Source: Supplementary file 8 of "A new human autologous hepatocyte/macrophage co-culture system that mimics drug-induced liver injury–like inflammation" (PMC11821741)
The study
The authors culture primary human hepatocytes together with macrophages, either hepatic macrophages from the same liver sample (co-culture CoC1) or macrophages derived from the THP1 cell line (CoC2), seeded at 4 hepatocytes to 1 macrophage, for use in tests of drug-induced liver injury.

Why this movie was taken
It is part of the basic description of culture morphology. It shows CoC1 from one donor (D09, listed with polycystic liver disease), whose liver tissue is described as taken after portal vein embolization. No drug treatment is mentioned for it. Single panel, transmitted-light time-lapse in grey, with no fluorescent marker. Coloured numbered circles and lines are drawn on the images and appear to be tracks of individual cells, one colour per track; colours do not report a molecule. The tracked cells are probably macrophages, but the available text does not say so. Frame interval, total duration and scale are not given, and no clock or scale bar is visible.

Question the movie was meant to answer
How do the different cells in this co-culture look and behave over time, and does their position or shape change?

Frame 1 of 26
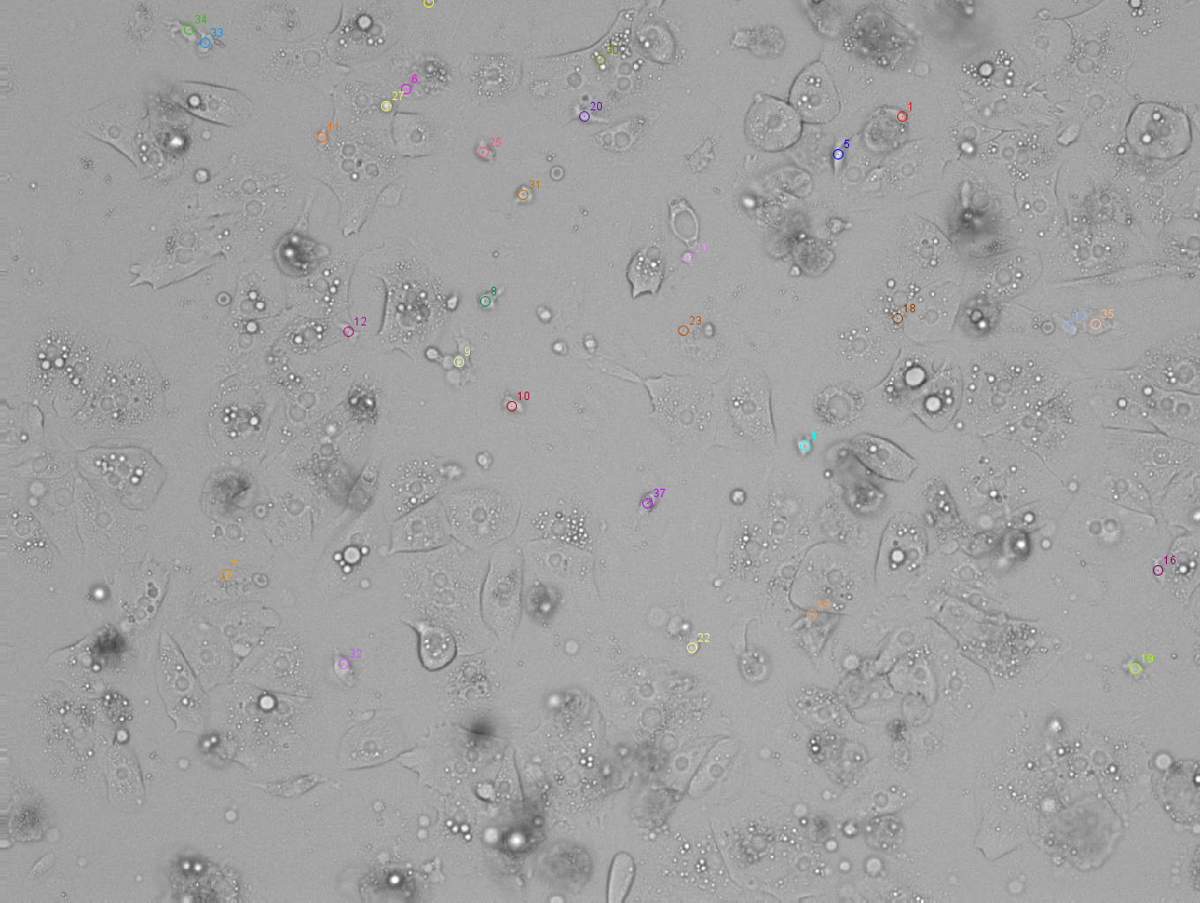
Human hepatocytes and macrophages from one liver share this dish, seeded four to one. In the liver, hepatocytes handle metabolism, bile secretion and drug detoxification, while resident macrophages (Kupffer cells) patrol the sinusoids, engulf debris and release cytokines that alter hepatocyte metabolism and sensitivity to drugs. That crosstalk is why the two are combined for liver-injury testing. Here no drug is mentioned, so the movie asks how each cell type behaves at baseline.

The hepatocytes have attached and spread into thin, flat polygons with round nuclei, but they form loose islands with bare substrate between them rather than a closed sheet, and I cannot make out clear bile canaliculi. Many are packed with bright, highly refractile droplets, probably stored lipid, and a few hold one or two very large ones; whether this reflects the donor's liver or culture stress cannot be told here. Dark, rounded bodies lying out of focus above the layer are probably dead or poorly attached cells, potential targets for phagocytosis.

The small, compact cells carrying many of the track marks, in the gaps and against hepatocyte borders, are probably the macrophages, though without a marker other non-parenchymal cells remain possible. Motility cannot be judged from one frame.

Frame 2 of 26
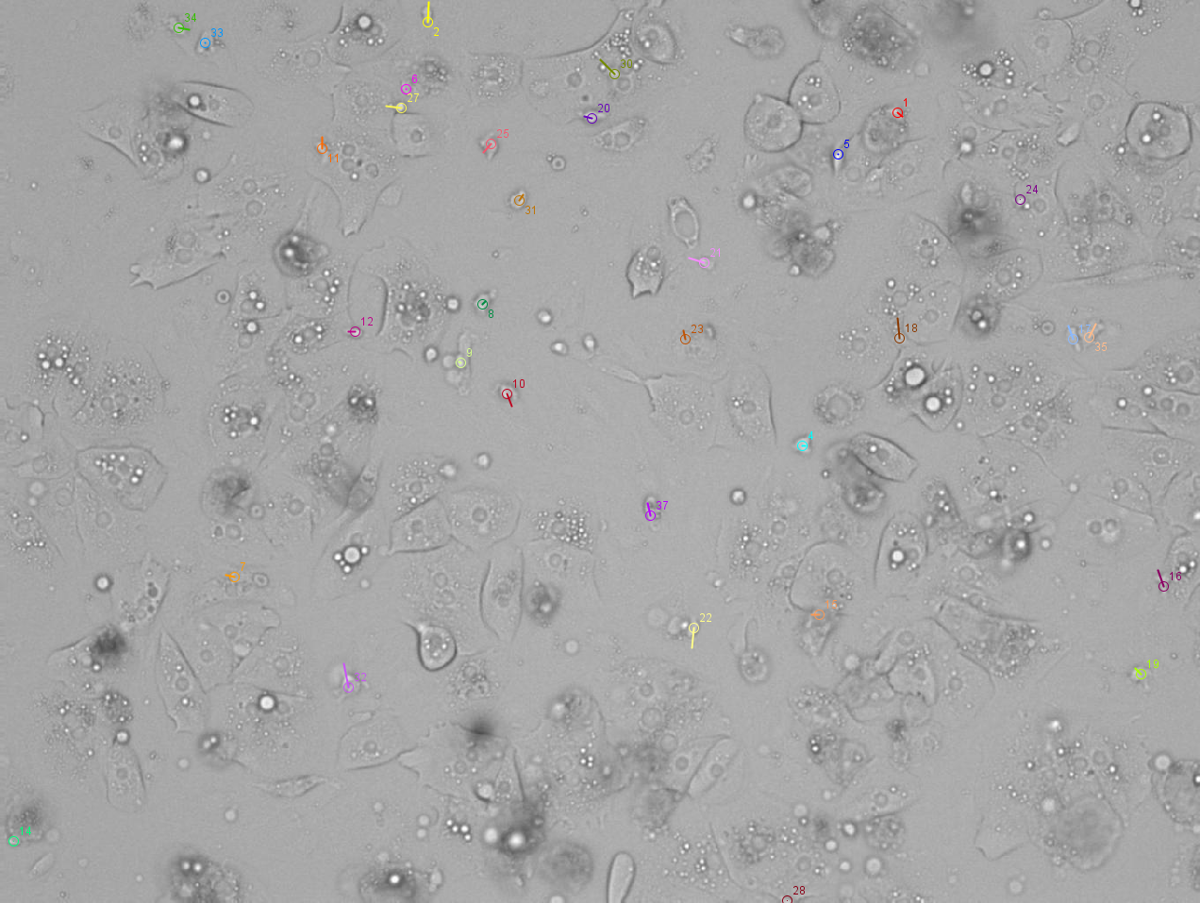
The small cells, probably macrophages, are already crawling, while the hepatocytes hold their ground. Most new track segments span only a fraction of a hepatocyte's width, and they point in different directions: cell 10 moves one way while 32 and 37 go nearly the opposite way. The neighbouring hepatocytes keep their outlines and droplet patterns, so stage drift or flow cannot explain this. Cells 5 and 9 barely shift, so motility is uneven, though the shortest segments may partly reflect where the mark was placed.

Such scattered steps fit amoeboid searching, in which macrophages extend actin-driven protrusions and make weak, short-lived adhesions; hepatocytes are typically anchored by more stable contacts. One interval cannot separate random search from attraction to a target.

Cell 9 stays against a cluster of rounded bodies and now looks more drawn out along it. It may be probing debris, but no engulfment is visible.

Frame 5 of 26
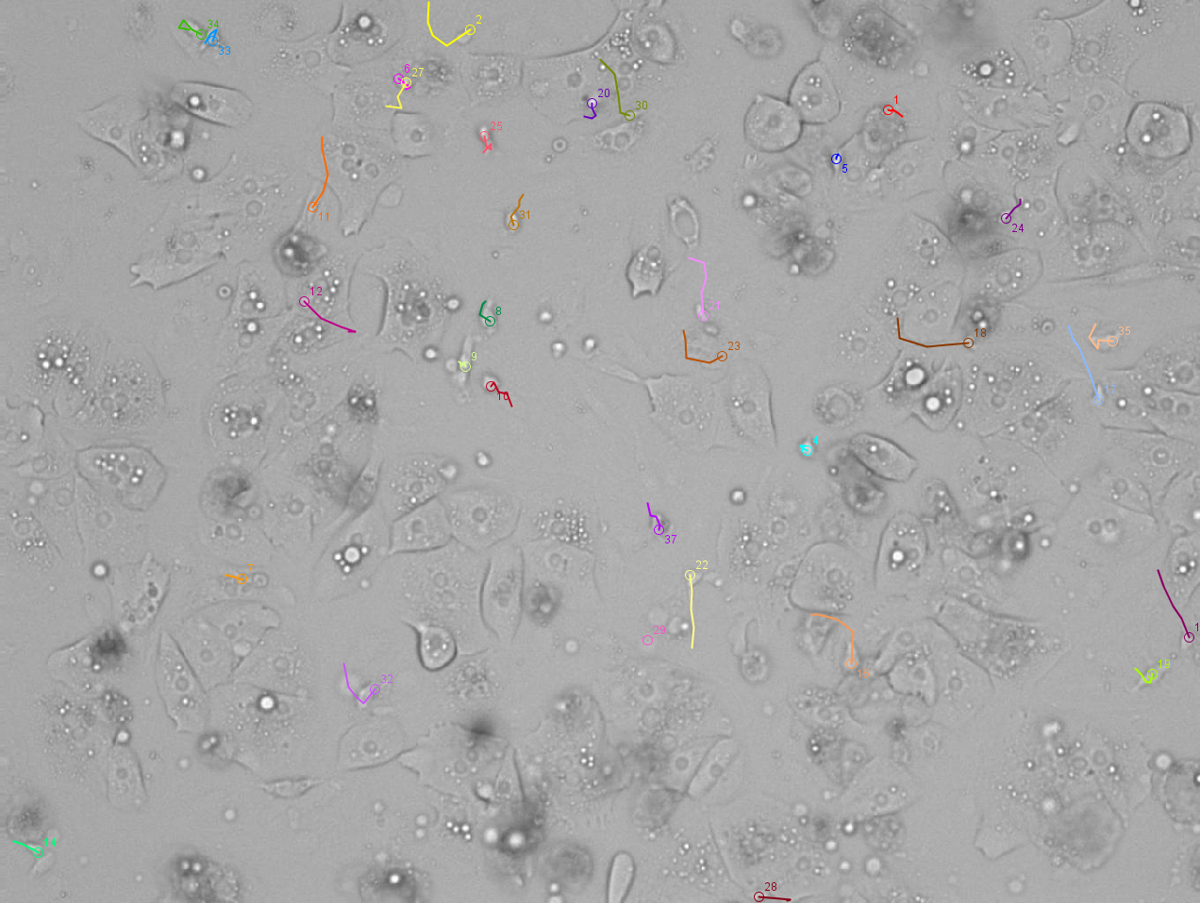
The small cells are now splitting into two behaviours: some hold a heading over several steps, while others search one spot. Cell 22 crosses a gap almost straight, and 17 and 16 also keep going the same way; 18 and 23 turn sharply and then continue on new courses. Cells 4, 5, 19 and 33 stay near where they began. Such persistence usually means that a cell keeps one actin-rich front and a contracting rear, and a sharp turn probably marks a new protrusion taking over. Headings still differ between neighbours, so a shared attractant is unlikely, though local cues remain possible.

Hepatocytes do not seem to block this traffic. Cell 15 skirts a hepatocyte's edge before turning away, and 12 travels into a droplet-laden island, though whether over or under the cells cannot be told. The hepatocytes keep their places, shapes and large droplets. Cell 9 remains by its rounded bodies without visible engulfment, so its contact outlasts a passing touch but its purpose is unclear.

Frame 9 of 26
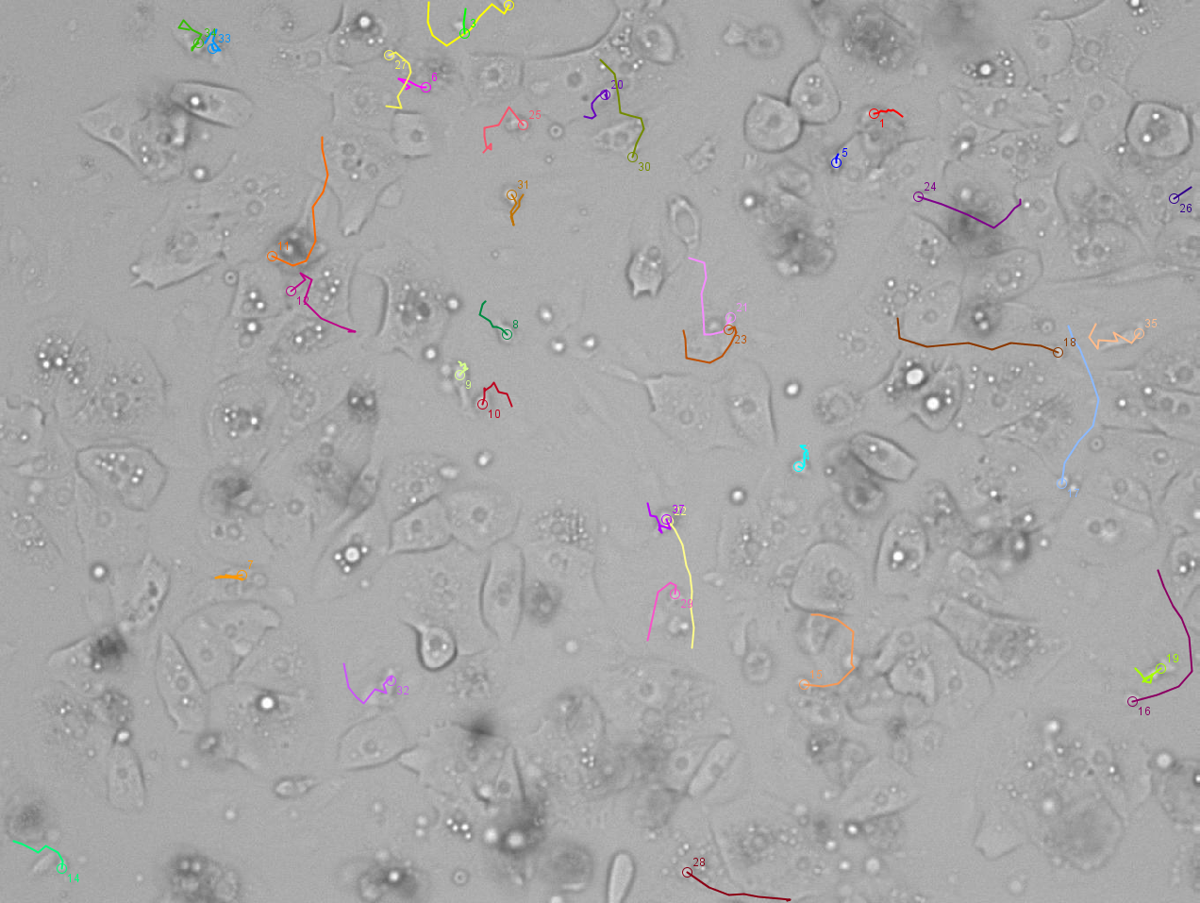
The macrophage-like cells are now meeting one another, and some change course as they do. Cell 22 bends off its straight path, reaches cell 37 and is still beside it a frame later. Cells 11 and 12 come together beside a dark rounded body; 12 turns back and 11 turns aside, as if contact reset their fronts, although the body itself could have deflected them. Cell 21 runs up to an unmarked bright oval cell, where 23 arrives too. Attraction by a released chemokine or chance could bring such cells together; a few meetings cannot decide it.

Other cells take their route from what they touch. Cell 23 is following the margin of a thin granular body, and 30 follows one side of a hepatocyte and rounds its corner. Adhesive or topographic guidance along an edge would explain this better than free search.

Cells also switch modes: 25 leaves its local search, and 24 changes from short steps to a long run, probably as one actin-rich front wins over competing protrusions. Cell 24 crosses the area of a dark, out-of-focus body without pausing, perhaps at another height. Cell 9 loses its upper extension while the lower one remains, beside its pale rounded bodies. Hepatocytes keep their positions and large droplets.

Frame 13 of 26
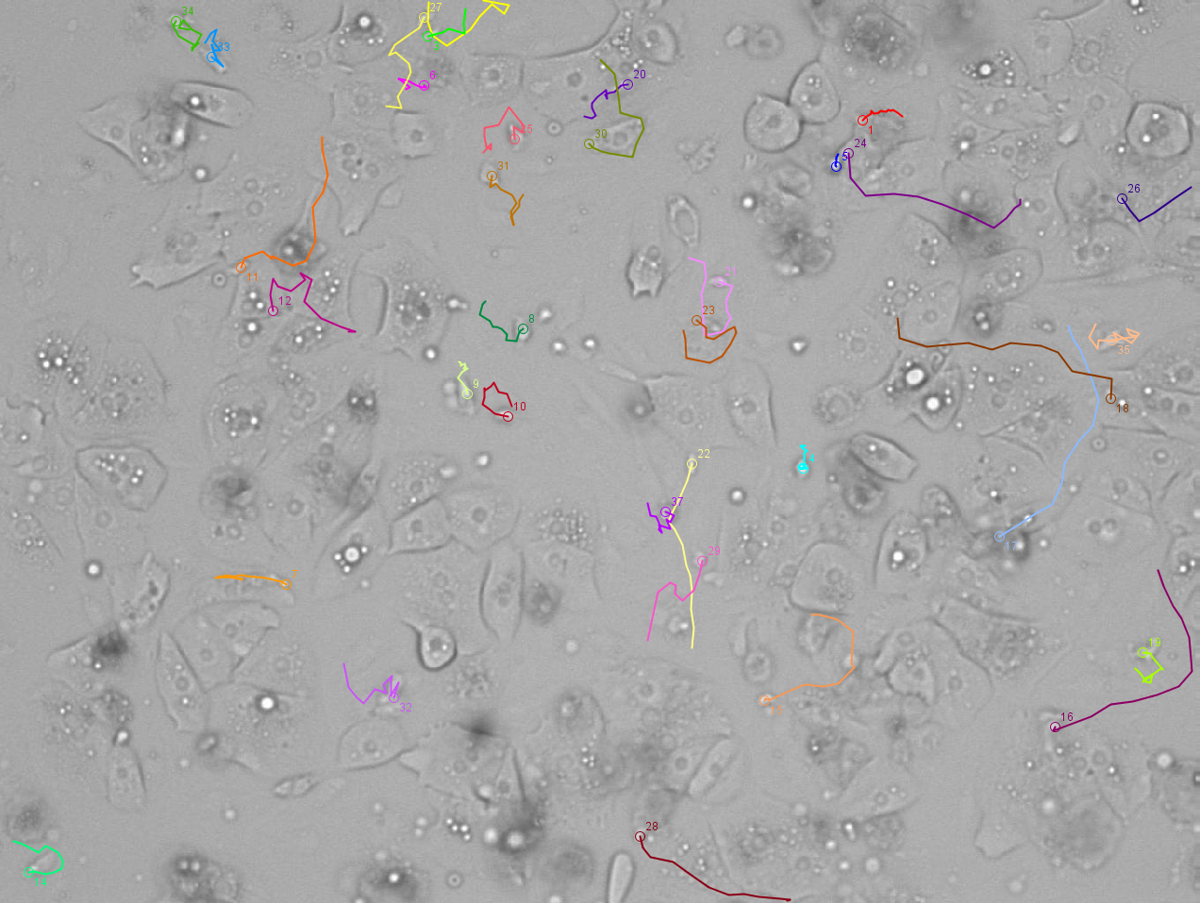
Cell 9 now moves off with its rounded bodies: the pale bodies travel in the same direction by more than their own diameter, while a bright body close by stays put. Flow or drift would have moved both, so the pale bodies are probably stuck to the cell, or are part of it. That is more than probing, but binding, uptake and large vacuoles cannot be told apart in transmitted light.

Meetings between the macrophage-like cells are proving brief. Cell 22 lingers beside 37, edges away, then speeds up and leaves on the far side, while 37 neither follows nor is carried along. Cells 21 and 23 also part, as do 11 and 12. This weakens lasting attraction and fits short-lived adhesion. Because 22 goes on past 37, simple contact repulsion is unlikely for that pair. Cell 24 turns and passes close to stationary 5, slowing a little but not stopping.

Long runs are ending too: 15 stops after a steady advance, and 16 stalls after its own, beside a droplet-rich hepatocyte. Their fronts have probably lost polarity for a while, though a local cue or obstacle could also hold them. Cell 11 leaves the dark body it was skirting with no sign of uptake, and 17 reaches a cluster of such bodies. The hepatocytes stay in place.

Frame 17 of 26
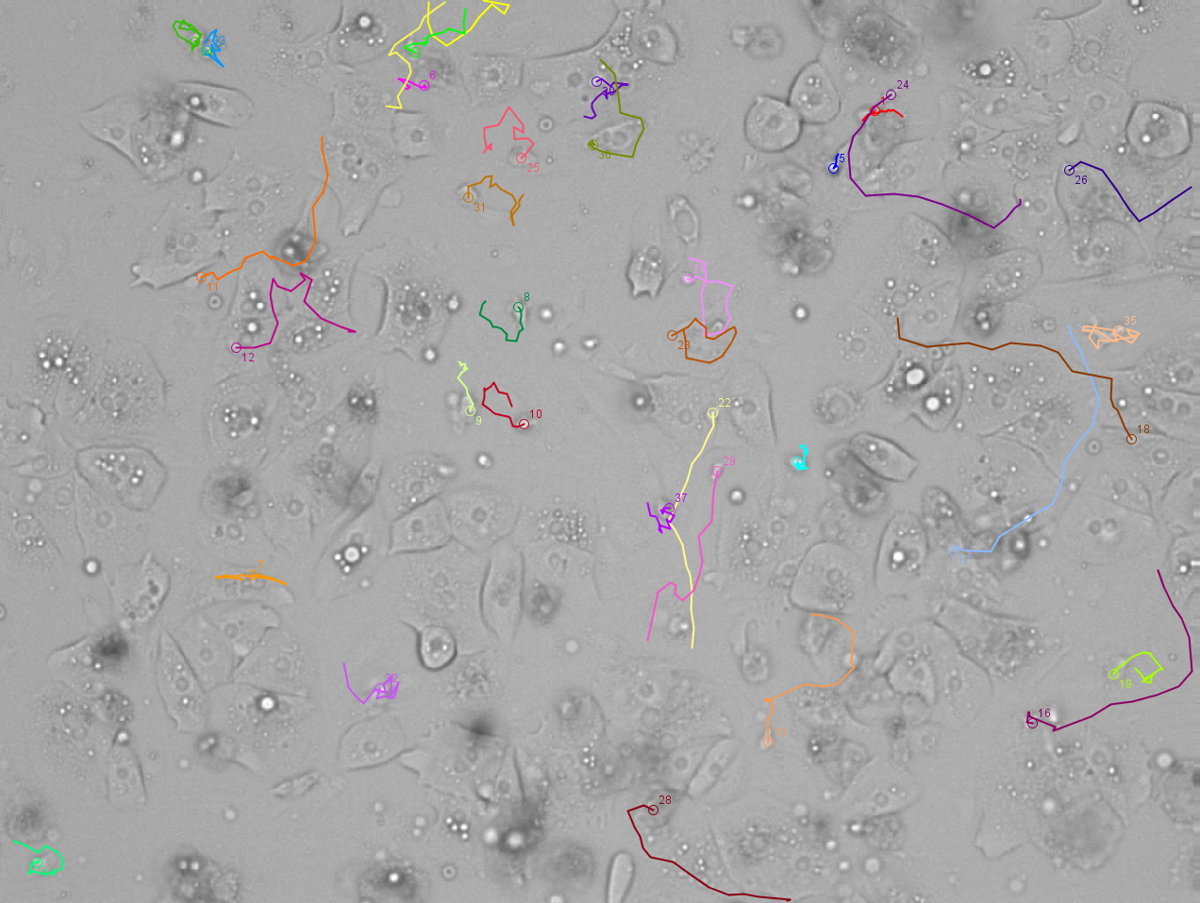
The macrophage-like cells are restarting their search, so several earlier halts were pauses. Cell 15 turns sharply and advances again, probably on a new actin-rich front, while 16 still dithers beside the droplet-rich hepatocyte and 35 shuttles back and forth. Cell 28 turns back, and 30 waits at the tip of the hepatocyte whose side it followed.

Cell 24 moves on from stationary 5 and runs onto cell 1, which has been working along the rim of a rounded hepatocyte. Cell 1 reverses along that rim as 24 draws up, and 24 then passes it. Contact may have turned cell 1, though coincidence remains possible in a cell that shuttles; 24 itself is neither tethered nor repelled.

Cell 29 has switched from a winding search to a run past 37 in nearly the same direction as 22. A shared local cue is possible, but 15, 17 and 18 travel elsewhere, so coincidence is as likely.

Cell 17 leaves its cluster of dark bodies without visible uptake, then slows beside a granular cell. Cell 9, in contrast, still takes its pale bodies along. Cell 12 skirts the lower side of a droplet-laden hepatocyte and is still against it. The hepatocytes keep their positions and large droplets, so traffic past them leaves them visibly unaffected.

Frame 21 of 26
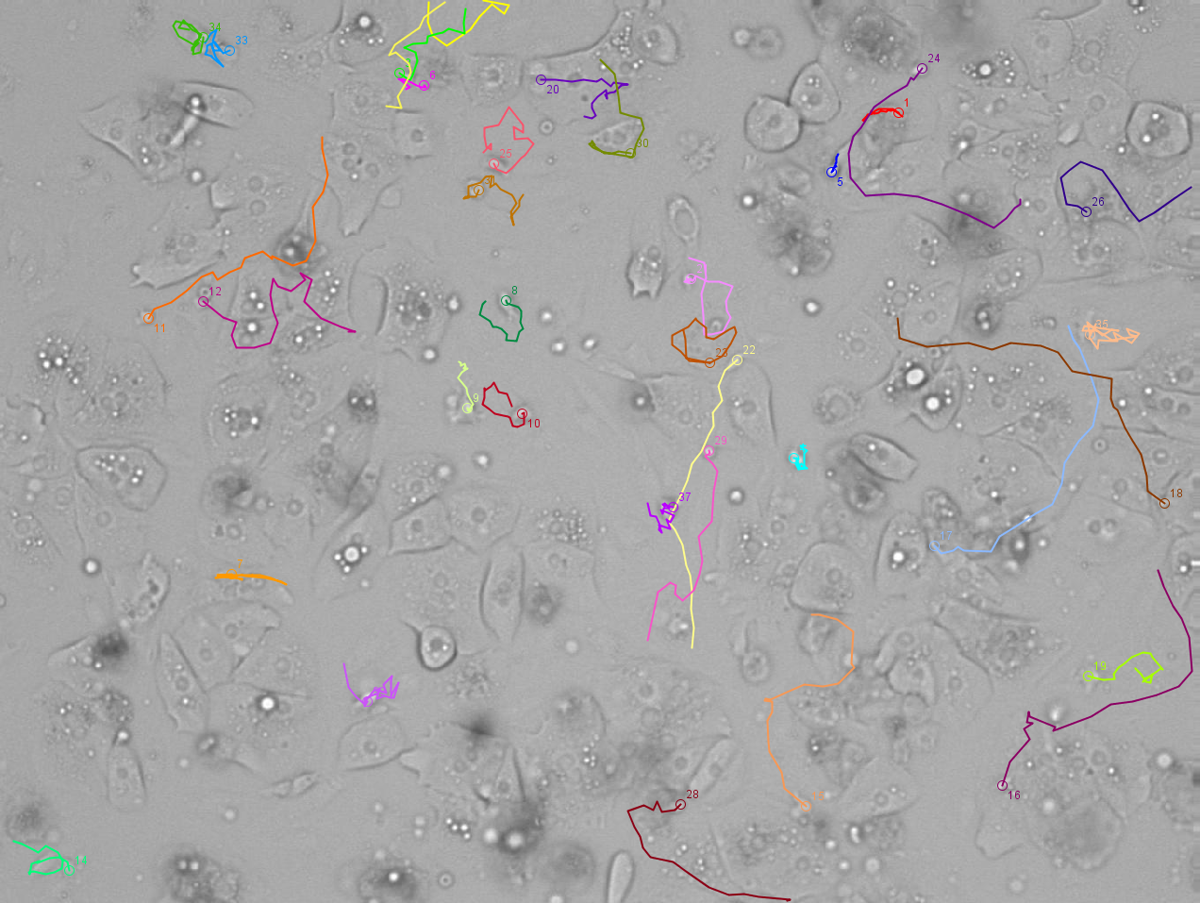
The macrophage-like cells keep exchanging pausing for running, and several runs follow the borders of other cells. Cell 16 ends its long dithering with small steps that lengthen into a run along the droplet-rich hepatocyte it had stalled against. Cell 23 completes its circuit and starts round the same granular body again, and 30 sets off back along the hepatocyte side it came by. Such retracing is not what an undirected search predicts; an edge or the substrate beside it probably guides these cells. In rat liver cultures, small motile non-parenchymal cells also alternate long runs with loops around hepatocytes (PMC13511627).

Cell 20 has left a tangled local search on a nearly straight course, as if one actin front had become dominant. The opposite change occurs in 29, which slows sharply while 22 continues ahead; that weakens a strong shared cue, though the two cells could differ in responsiveness. Cell 26 turns back. Cell 12 leaves the droplet-laden hepatocyte, so it was not trapped there.

Cell 17 now barely advances beside the granular cell; no uptake is visible. Cell 9 stops, and its pale bodies stop with it. One hepatocyte's margin sharpens where it meets a neighbour, as if that edge were lifting or pulling back; otherwise hepatocytes keep their positions and large droplets.

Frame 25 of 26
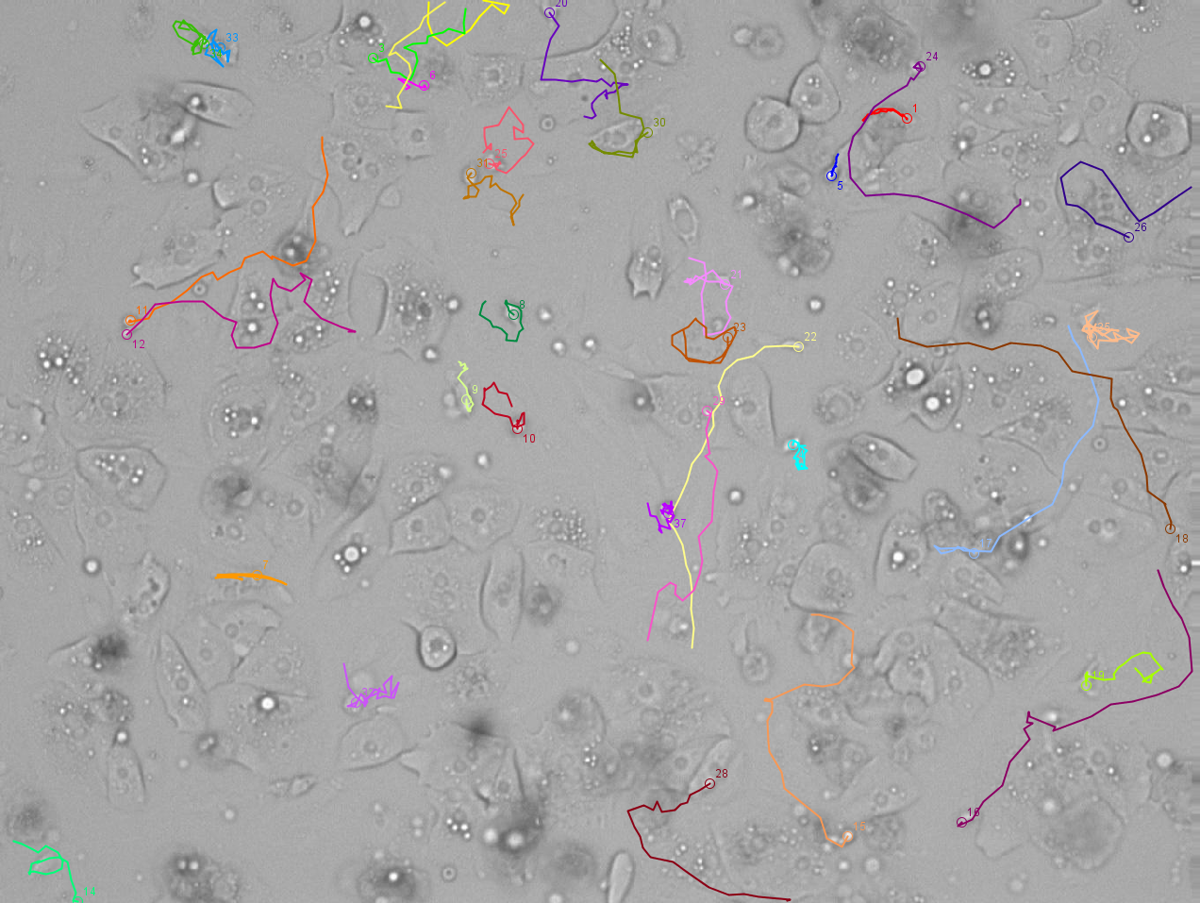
Earlier holds and shared routes dissolve as the macrophage-like cells go on searching. Cell 17 reverses from the granular cell along its own track, so that contact was temporary and left no visible uptake. A reversal this close to its old path probably means that a new actin front formed at the former rear. Cell 22 swings roughly sideways, while 29 joins the route 22 used some eight frames earlier. The divergence further weakens a common chemoattractant, although 29 could be following a trace left on the substrate.

Cell 12 catches up with 11, which has slowed, and the two lie together for a second time after their earlier meeting. Repeated meetings may simply reflect two cells working the same gap; only later frames could show whether this one lasts. Cell 16 runs along the droplet-rich hepatocyte to its far corner and stalls there. Cell 24 stays paused, 14 leaves its confined search, and 23 follows the granular body's margin again. Cells 5 and 37 stay local, as does 9, whose pale bodies remain with it.

The hepatocyte margin that had sharpened now rounds back as a thick, curved edge, a small retraction with no tracked cell touching it. Elsewhere hepatocytes keep their positions, outlines and large droplets, consistent with firm anchorage.

